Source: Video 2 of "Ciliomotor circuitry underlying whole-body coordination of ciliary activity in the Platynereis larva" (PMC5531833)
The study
The authors map the neurons that contact multiciliated cells by whole-body electron microscopy, and use activity imaging, transgenic labelling and neuron ablation to ask how the nervous system controls the cilia.

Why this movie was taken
It is part of the basic description of ciliary activity, comparing groups of cilia on the head. It shows the head of a larva (the text describes 3-day-old nectochaete larvae, mechanically immobilised between slide and coverslip; the caption gives no age). No drug or ablation is mentioned. Imaging is label-free differential interference contrast (DIC), greyscale, one panel; no fluorescent reporter. Labels in the first frame, absent from the last, mark the crescent cilia (top centre, front of the head), the akrotroch (head cilia, upper left), an eye (dark spot) and the prototroch (main ciliary band between head and trunk, lower left). The caption says paratroch where the label says prototroch. Recorded and played at 30 frames per second, 300 frames, about 10 s. No scale bar.

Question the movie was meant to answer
How does the activity of each labelled group of cilia behave over time, and how does its timing compare between the groups?

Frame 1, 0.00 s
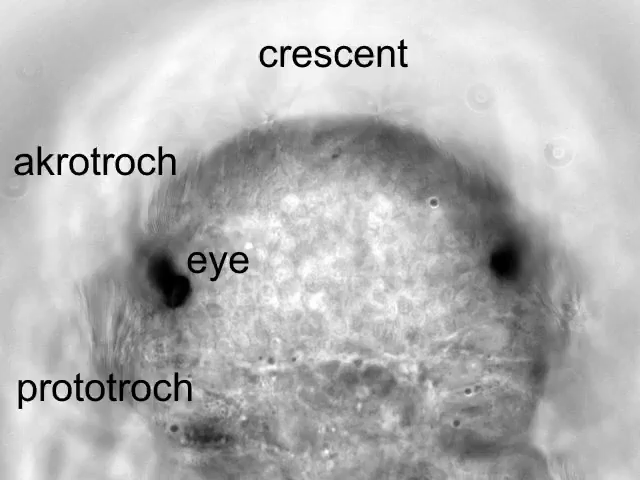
The head of this *Platynereis* larva carries several sets of multiciliated cells, each bearing many motile cilia driven by dynein. The prototroch, the main ciliary band, lies between head and trunk and provides much of the thrust for swimming; the akrotroch and the crescent cells lie further forward on the head. Cilia can beat without nervous input, but in this and other marine larvae neurons are known to arrest them or change their beat frequency, with consequences for swimming and sinking. The dark eyes are pigment cups, useful here as fixed landmarks. Because the animal is held still, the movie can ask whether each ciliary group beats continuously or in bouts, and whether the groups switch together, independently or in opposition.

At this moment the prototroch cilia are probably arrested: beside the eye they stand out as separate, roughly parallel filaments directed forward along the head, whereas cilia in full beat would tend to blur. The akrotroch also shows fine, resolved filaments, so it may be resting too. At the crescent, only faint, fine tufts project from the front margin, and their activity cannot be judged. A single short exposure could also catch cilia mid-stroke, so the following frames must test this reading.

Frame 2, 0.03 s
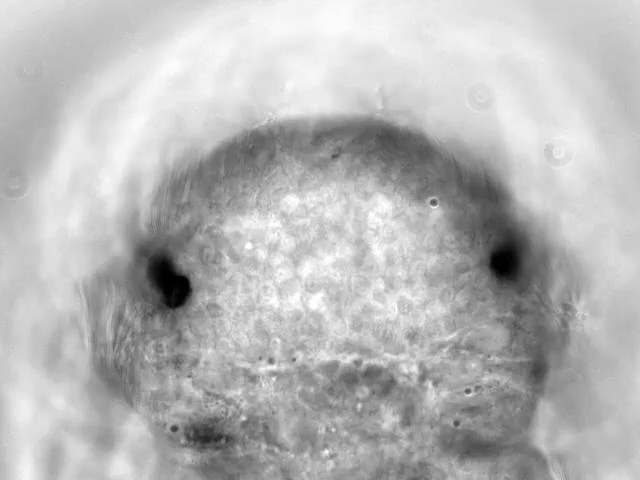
The prototroch stays arrested across this interval, which strengthens the first reading. Beside the eye its cilia keep the same forward-pointing, parallel alignment. In *Platynereis* larvae, these cilia typically beat at roughly 10-20 Hz, so 33 ms should carry them through a large part of a stroke, and a beating band would also show neighbours at different phases. The akrotroch filaments likewise hold their positions, so both bands are probably held at rest together, plausibly by a shared neural signal, although stillness alone cannot show what holds them.

The crescent cilia seem to behave differently. Their fine tufts at the front margin change shape: one that was a low fan now stands more upright, and a faint tip appears farther from the surface near the other. This suggests that the crescent cells are moving their cilia while the two bands rest, but with such faint tufts and only two frames, opposed activity remains a hypothesis.

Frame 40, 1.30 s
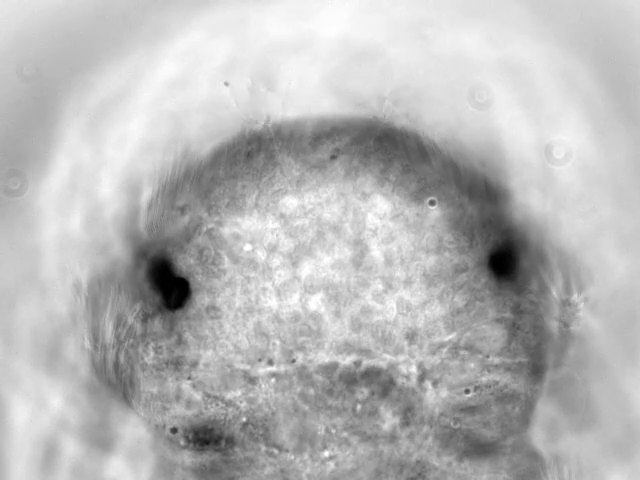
The prototroch and akrotroch stay arrested for most of this interval, interrupted by brief twitches. The akrotroch filaments and the prototroch bundles beside the paired eye spots lie forward in nearly the same pose throughout, which supports the first reading of sustained arrest. Near 0.8-0.9 s some akrotroch cilia on both sides of the head flick outward for about 0.1 s, and prototroch bundles on the single-eye flank loosen and re-form at the same moment, while the prototroch beside the paired eye spots barely stirs. A second, smaller akrotroch flick follows near 1.1 s, again on both sides. Each time the cilia return to the forward pose, so these look like incomplete escapes from arrest by a few cilia rather than beating. Their shared timing across separated cells suggests a common signal that briefly weakens, though the movie does not show it.

The crescent cilia behave differently. Their paired tufts change pose continually, from tall and upright to low to a spread fan, with no pause, and one may stand while the other lies low, so the two sides need not be in phase. The crescent therefore beats while both bands are held, which favours opposed activity.

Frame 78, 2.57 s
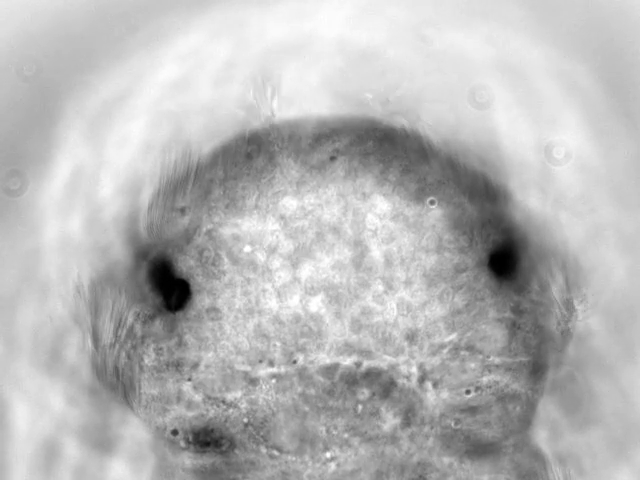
The prototroch and akrotroch remain arrested, with further short twitches, while the crescent cilia keep beating. Beside the paired eye spots the prototroch bundles hold almost the same forward-pointing pose from 1.30 to 2.57 s, and the akrotroch filaments stay long and parallel apart from a flick of the outermost cilia near 1.75 s and a very small one near 2.15 s. Beating at 10-20 Hz would scramble these poses within one or two images, so the bands are held, not running.

The prototroch on the single-eye flank escapes more often. Its tuft loosens near 1.35, 1.75 and 2.05 s and re-forms each time within about 0.15 s. The 1.75 s event coincides with the akrotroch flick on both sides of the head, but the one at 1.35 s is largely its own, so the holding signal seems shared yet not equally effective on every cell.

The crescent tufts pass through low, spread and upright poses without stopping. Both stand up near 2.13 s, but by 2.57 s one is a tall fan while the other lies low, so the two sides are not locked in phase. Activity of the crescent during a long arrest of the bands strengthens the case for opposed control.

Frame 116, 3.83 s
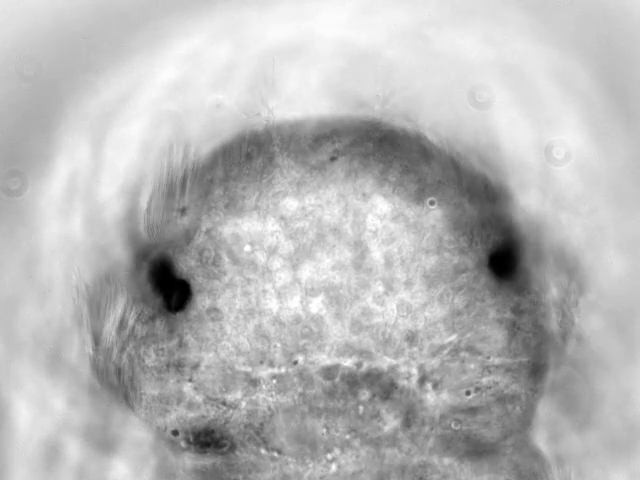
The akrotroch and the prototroch beside the paired eye spots are still held at rest while the crescent cilia keep beating. From 2.57 to 3.7 s the akrotroch filaments stay long, parallel and forward-pointing, and the neighbouring prototroch bundles keep nearly the same alignment. The arrest has now lasted, with twitches, for almost four seconds.

Twitches recur. The single-eye flank loosens near 2.9 and 3.3 s, and a few outer akrotroch cilia flick outward at 3.3 s. Near 3.78 s the akrotroch and both prototroch flanks stir together for about 0.1 s, most strongly on the single-eye flank, whose bundles are left faint and loosened at 3.83 s. The regrouped akrotroch at 3.83 s is therefore the end of a small active stroke, not passive sway.

The crescent tufts change pose at an unchanged pace: one goes from tall to low by 3.20 s as the other rises from low to upright. A shared neural signal probably holds the bands. In other work on *Platynereis*, cholinergic ciliomotor neurons are active during ciliary arrests (PMC7017327), and some of them also contact the crescent cell (PMC5498132). The movie shows only the cilia, not that signal.

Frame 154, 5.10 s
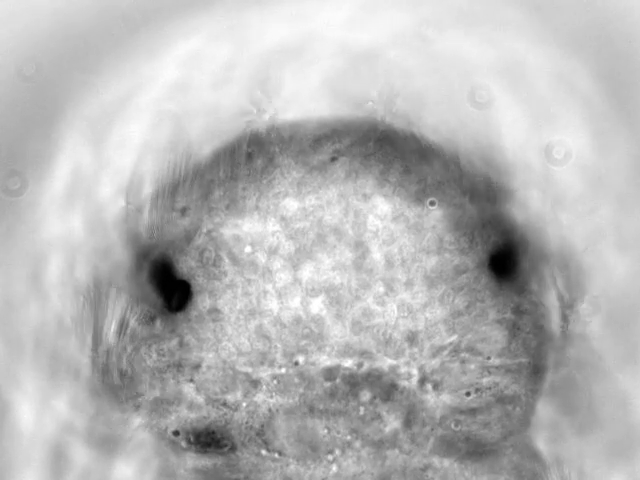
The bands' arrest begins to break into separate strokes that the akrotroch and prototroch share. The akrotroch throws cilia outward near 4.0 s, then near 4.3 and 4.6 s on both sides of the head. In the last two events the prototroch beside the paired eye spots also moves clearly for the first time: its outer bundles lift away from the body and settle again. The single-eye flank sweeps strongly at 4.3 s, only weakly at 4.6 s, and stays somewhat restless until 5.0 s. Each stroke lasts 0.1-0.2 s, and between strokes the akrotroch filaments return to the ordered, forward-pointing pose. These are single strokes from a held position, not sampled continuous beating.

The strokes are larger than the earlier twitches and come about every 0.3-0.5 s, as if the holding signal were weakening or arriving in pulses. By 5.10 s the prototroch beside the paired eye spots is loosening again along its rear part, so another stroke may be starting.

The crescent tufts keep changing pose at nearly the same pace, before, during and after the strokes. Brief strokes of the bands are therefore not enough to stop the crescent cilia, so any opposition between them does not work stroke by stroke.

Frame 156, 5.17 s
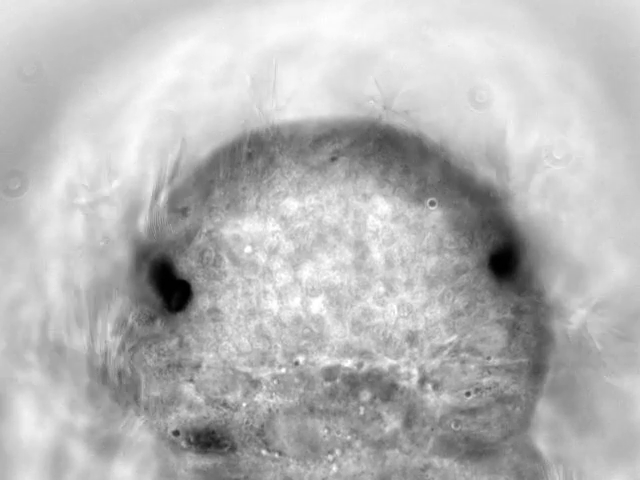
All three ciliary groups are moving within these 67 ms, so the larva shows no opposition here. The cilia swing far between successive frames, too fast and too far for passive sway, so these are active strokes. On the single-eye flank, prototroch cilia go from long bundles lying along the body, to a compact streak, to an outward splay. Akrotroch filaments start fine and parallel, curve, then gather into spikes as others reach away from the head. Beside the paired eye spots, prototroch bundles stay aligned until 5.14 s, then loosen and shorten, so the akrotroch reaches outward slightly before the prototroch. This stroke is larger than the isolated ones before it and involves both flanks, which suggests that more cells have escaped the arrest.

One crescent tuft begins to rise by 5.14 s and stands tall at 5.17 s, when the other is also raised and spread, so the two sides can move together. Dynein-driven beating explains these movements; three frames cannot show whether a shared neural signal started them or each cell beats on its own rhythm.

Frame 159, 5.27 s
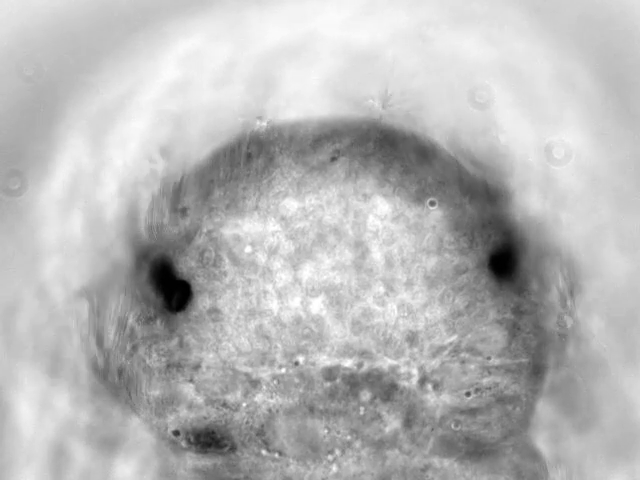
The prototroch and akrotroch appear to complete a stroke and recover within this 100 ms, so both bands are beating rather than held. Beside the paired eye spots, some prototroch cilia reach outward and rearward by 5.20 s while others stay forward. By 5.24 s the bundle lies closer to the body, and at 5.27 s long, parallel bundles point forward again, as expected for a power stroke followed by recovery near the surface. The single-eye flank similarly goes from outward splay to bundles beside the body.

The akrotroch sweeps outward, shortens, then lies as ordered filaments against the head. Cilia on the opposite side of the head fan out at 5.20 s and also lie flat by 5.27 s, suggesting similar timing on both sides.

Ordered poses at about 5.10 and 5.27 s suggest a cycle near 0.17 s, if only one stroke intervened. The crescent tufts differ: one drops and stays low while the other lowers, then rises, so their brief agreement did not last. Whether the bands now pause or continue beating remains open.

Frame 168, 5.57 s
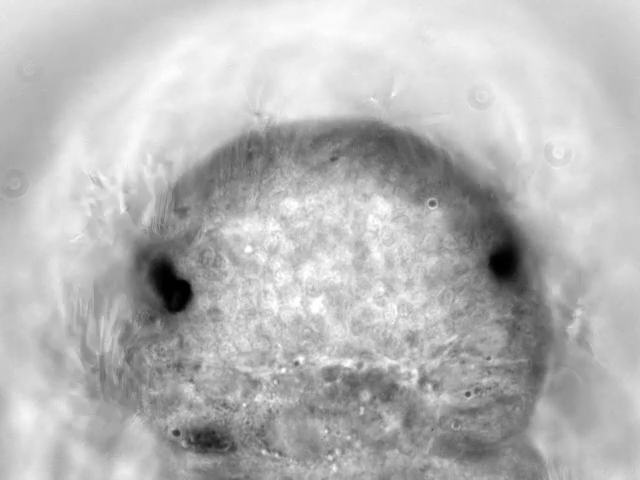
The prototroch and akrotroch briefly pause between strokes, then launch together. From 5.27 to 5.40 s the akrotroch filaments stay ordered against the head and the prototroch bundles beside the paired eye spots keep pointing forward. By 5.47 s the akrotroch begins to gather and lift; at 5.54 s it throws curved cilia outward as the prototroch bundles loosen, and both spread further at 5.57 s. On the single-eye flank, prototroch cilia shift slightly, then bunch outward by 5.57 s. My 0.17 s estimate therefore fits the length of one stroke and recovery better than a steady beat period: these launches are roughly 0.4 s apart.

Similar timing across separate bands suggests shared neural gating of dynein-driven beating, though flow from one band might also help trigger the other.

The crescent tufts keep changing pose during the pause, so they are not held with the bands. Both stand tall at 5.57 s, as at 5.17 s when the bands were swinging; a linked brief hold is possible, but two instances cannot establish it.

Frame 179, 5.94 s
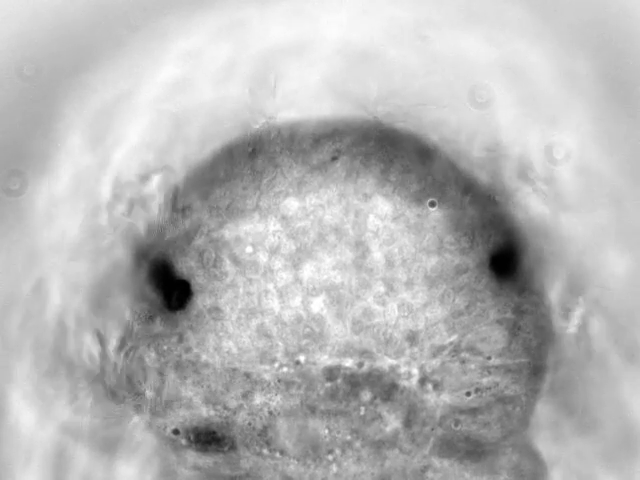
The prototroch and akrotroch have moved from a brief pause into a run of beats. No ordered, forward-pointing pose persists from one view to the next, unlike at 5.27-5.40 s. Beside the paired eye spots, prototroch cilia reach outward and rearward at 5.64 s, draw in by 5.70 s, reach out again at 5.87 s and form short, curved tufts by 5.94 s. The single-eye flank also splays outward at 5.64 and 5.87 s, so both sides are active together.

The akrotroch alternates between upright bundles (5.64, 5.74, 5.87 s) and cilia thrown outward (5.70, 5.80, 5.94 s). This suggests about 8 beats per second, although the sparse views could disguise a faster rhythm. A shared release from neural inhibition could restart dynein-driven beating in both bands; the movie does not show the signal.

The crescent tufts keep changing while the bands beat: both lower by 5.64 s, and by 5.94 s one is upright and the other low. This weakens the linked tall hold I suggested, and strict opposition too.

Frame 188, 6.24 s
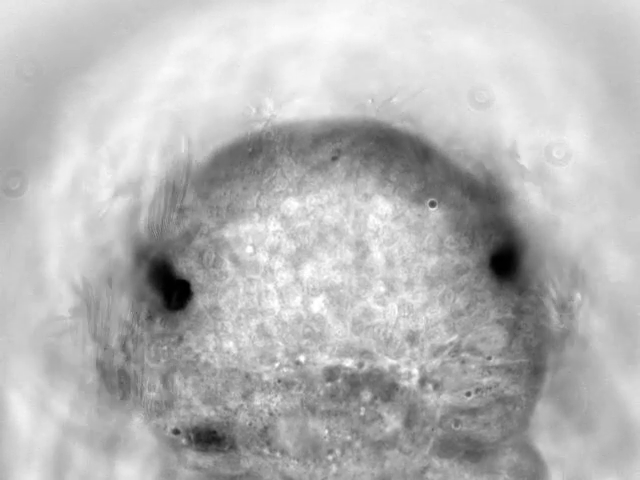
The prototroch and akrotroch keep beating for most of this interval, then appear to settle back toward their resting pose together. The akrotroch throws its cilia outward at 5.94 and 6.04 s, with a more upright bundle between them, and still shows curved, bent cilia at 6.14 s. This spacing fits about 10 beats per second, slightly above my earlier estimate. By 6.20 s its filaments lengthen and align, and at 6.24 s they stand parallel and forward-pointing. The prototroch beside the paired eye spots follows a similar course, from short, curved tufts and rearward-reaching cilia to long, forward-directed bundles.

If this alignment lasts, the run that began near 5.5 s took about 0.7 s, and a shared inhibitory signal may have ended it. One ordered frame could equally be the recovery phase of another stroke. On the single-eye flank, prototroch cilia still splay at 6.24 s, so a whole-band stop is not shown.

The crescent tufts change pose during the run and are low and spread at 6.24 s; no clear opposition to the bands appears.

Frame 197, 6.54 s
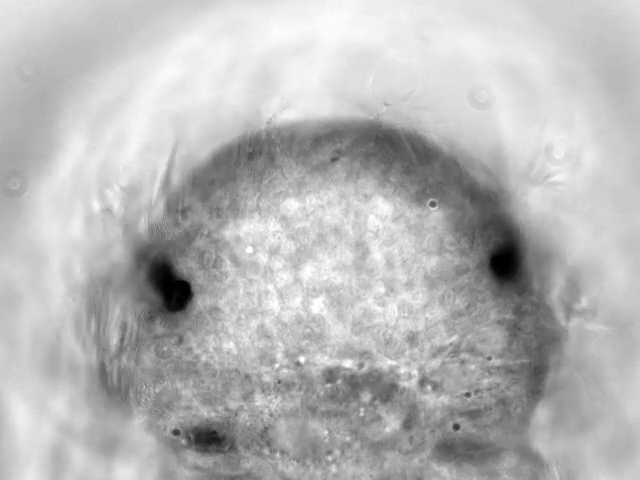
The akrotroch and the prototroch on both flanks pause together for about 0.2 s, then begin to release. From about 6.27 to 6.43 s the akrotroch filaments stay parallel against the head, the prototroch bundles beside the paired eye spots keep pointing forward, and the single-eye flank also holds an unchanged fan of short bundles. At about 10 beats per second this would span roughly two strokes, so the alignment at 6.24 s marked a real stop after a run of about 0.7 s, and it reached the whole visible band. All of these groups stir again within about one image of 6.45 s. By 6.54 s the akrotroch throws cilia outward on both sides of the head and the single-eye prototroch reaches outward, while the prototroch beside the paired eye spots has only loosened.

Near-simultaneous stopping and starting of separate cells on both sides favours a shared neural signal over flow coupling, which would need one band to move first.

The crescent tufts rise, spread and lower during the pause. They had moved somewhat less during the preceding run and return to their earlier pace while the bands are held. This is the reverse of the bands' behaviour and supports opposed control, though in the preceding run the crescent slowed without stopping.

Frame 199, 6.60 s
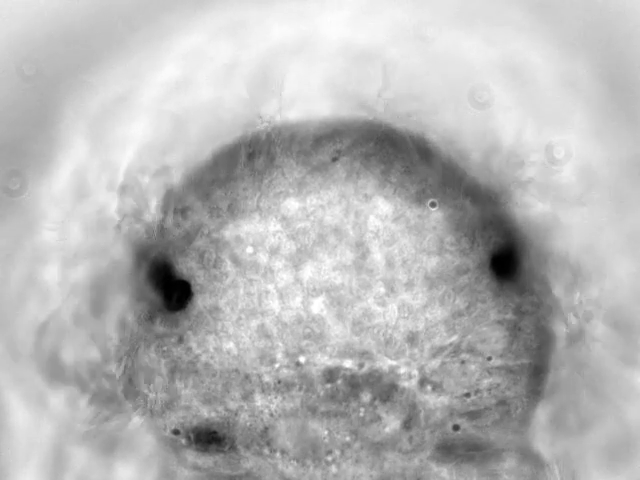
The prototroch now leaves its pause and makes a full stroke on both flanks, confirming the release suggested by its loosened bundles at 6.54 s. Beside the paired eye spots, the forward-pointing bundles splay away from the body at 6.57 s, and by 6.60 s most cilia arch outward and rearward, as expected for a power stroke. On the single-eye flank, cilia sweep outward and rearward by 6.57 s, then shorten by 6.60 s.

The akrotroch was already reaching outward at 6.54 s, spreads further at 6.57 s and is curved and nearer the head by 6.60 s, probably in recovery. Its outward stroke is ahead of the prototroch's beside the paired eye spots by roughly 30-60 ms, as in the launches near 5.15 and 5.55 s. All the bands stirred together near 6.45 s, however, so a shared release followed by a longer build-up in the prototroch explains the lag better than one band setting off the other.

The crescent tufts go from low and spread to tall by 6.60 s. A tall pose near a band stroke recurs, but the tufts also stood tall during the long arrest, for example near 2.13 s, so it is probably one phase of their own beat.

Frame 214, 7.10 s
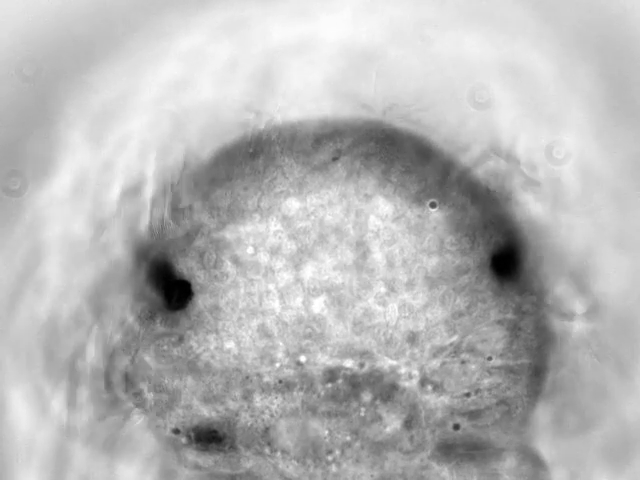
The prototroch and akrotroch turn the release near 6.5 s into a second run of beats, lasting about 0.6 s so far. Beside the paired eye spots, prototroch cilia take a new pose at nearly every view: spread outward and rearward until 6.77 s, drawn into bundles near the body by 6.87-6.94 s, then splayed and curved forward by 7.10 s. On the single-eye flank they go from long rearward streaks to a compact tuft, so both sides are active. Dynein-driven strokes explain these changes.

The near akrotroch passes through upright and slanted bundles and is nearly parallel at 7.00 and 7.10 s, but it keeps moving between those views, and akrotroch-like cilia across the head still arch outward at 7.10 s. The parallel pose is therefore a stroke phase, not a pause.

The crescent tufts leave their tall pose by 6.67 s and keep changing, but more sluggishly: both move at about 60-70% of their pace during the long arrest, whereas they were back at full pace in the pause just before. The crescent may thus be slowing while the bands run. Part of this drop could come from cilia leaning out of focus.

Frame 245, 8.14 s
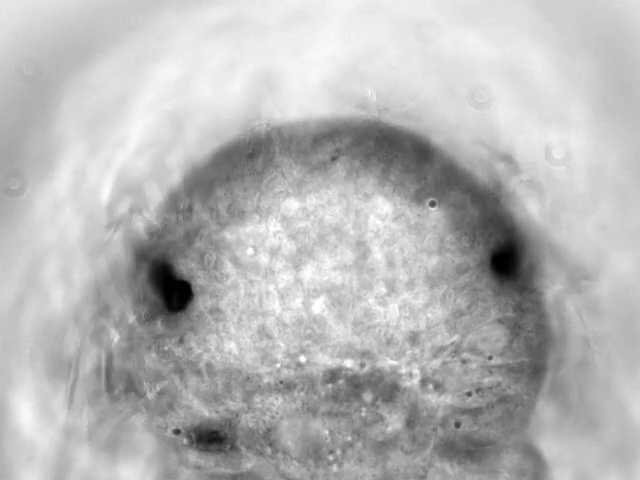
The crescent cilia now largely stop while the prototroch and akrotroch keep beating, which is the clearest opposition so far. The tufts stand taller near 7.4 s; from about 7.5 to 8.1 s both stay as low, spread fans whose individual cilia remain resolved and change only slowly. Their movement falls to roughly 30-45% of its level during the long arrest. Because the same fan persists through successive images, this is a hold rather than beating sampled at one phase, and the sharp cilia argue against simple loss of focus.

The bands beat without a break throughout. The akrotroch reaches outward by 7.27 s, stands in long forward bundles at 7.44 s, then slants, bends and lies low and rearward by 8.14 s. Prototroch bundles regroup between views on both flanks. This run has lasted about 1.7 s, more than twice the earlier 0.7 s run, so the duration of release from arrest varies.

The crescent stopped about a second after the bands started, so its switch may be slower, or may need a sustained run. Other work on this larva describes crescent cilia that beat alternately to the body bands, and cholinergic Loop neurons as the crescent cell's only synaptic input (PMC5498132), which could link the two states. One tuft starts to change pose again near 8.1 s.

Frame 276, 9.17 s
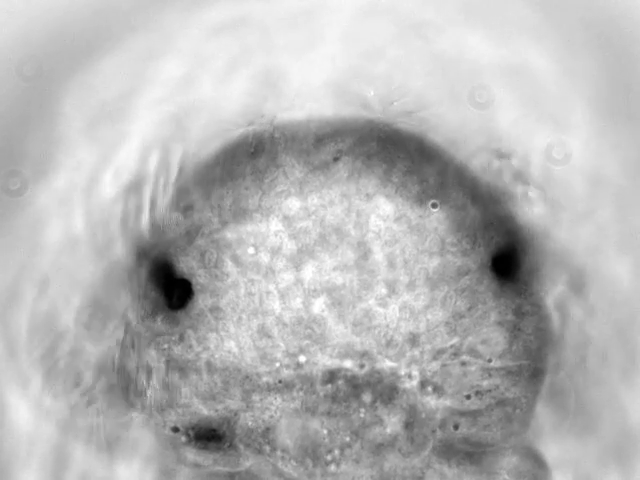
The prototroch and akrotroch continue in one unbroken run, now about 2.7 s since the release near 6.5 s. Beside the paired eye spots, prototroch bundles point forward until 8.47 s, shorten near the body by 8.67 s, reach faintly outward by 8.84 s, then form short bundles with some cilia trailing rearward. The akrotroch goes from low to upright, low again at 9.00 s, then long and parallel at 9.17 s. The movement never pauses, so that last pose is a stroke phase.

The bands therefore share starts and stops without matching each stroke, as expected if nerves gate beating while dynein and local flow set its rhythm. In this species serotonin speeds ciliary beating and suppresses arrests, and serotonergic ciliomotor activity goes with beating (PMC5498132, PMC7017327), so a serotonergic phase could sustain so long a run; the movie does not report it.

The crescent cilia stay subdued but are not fully stopped. The tuft on the paired-eye side moves in short bouts, mainly near 8.2-8.6 s and 8.9 s, while the other stirs near 8.3 s and then keeps a nearly fixed fan. By 9.1 s both are almost still. The crescent's rest is thus intermittent during the run, with roughly half its earlier movement overall.

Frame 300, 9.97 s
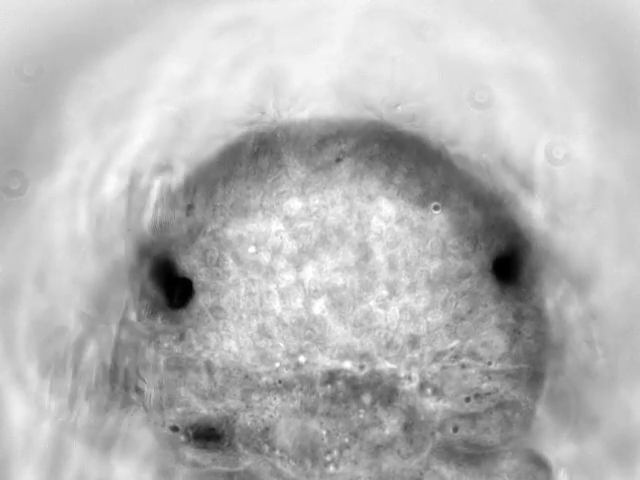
The prototroch and akrotroch beat until the movie ends, extending the unbroken run to about 3.5 s. The akrotroch leaves its parallel pose of 9.17 s, lies bent and outward at 9.44 s, stands upright by 9.70 s, then bends again at 9.84 s. Beside the paired eye spots, prototroch cilia reach outward and rearward at 9.30 s, arch in loops and later trail rearward. The loops recur because images fall at similar stroke phases; the band keeps moving between them.

The crescent cilia are mostly held. The tuft on the paired-eye side keeps one low pose from about 9.1 s until it stirs at about 9.87 s, with under a fifth of its movement in the long arrest. The other keeps a spread fan until about 9.6 s, rises tall near 9.77 s and is low again at the end, so the two sides can escape the hold separately.

Across the movie the relation is therefore opposed: the crescent beats fully while the bands are arrested, slows when they run, and comes to rest for long stretches of the last, sustained run. The opposition is graded and delayed rather than a strict switch. A shared neural command with opposite effects on the two kinds of cell would explain it.

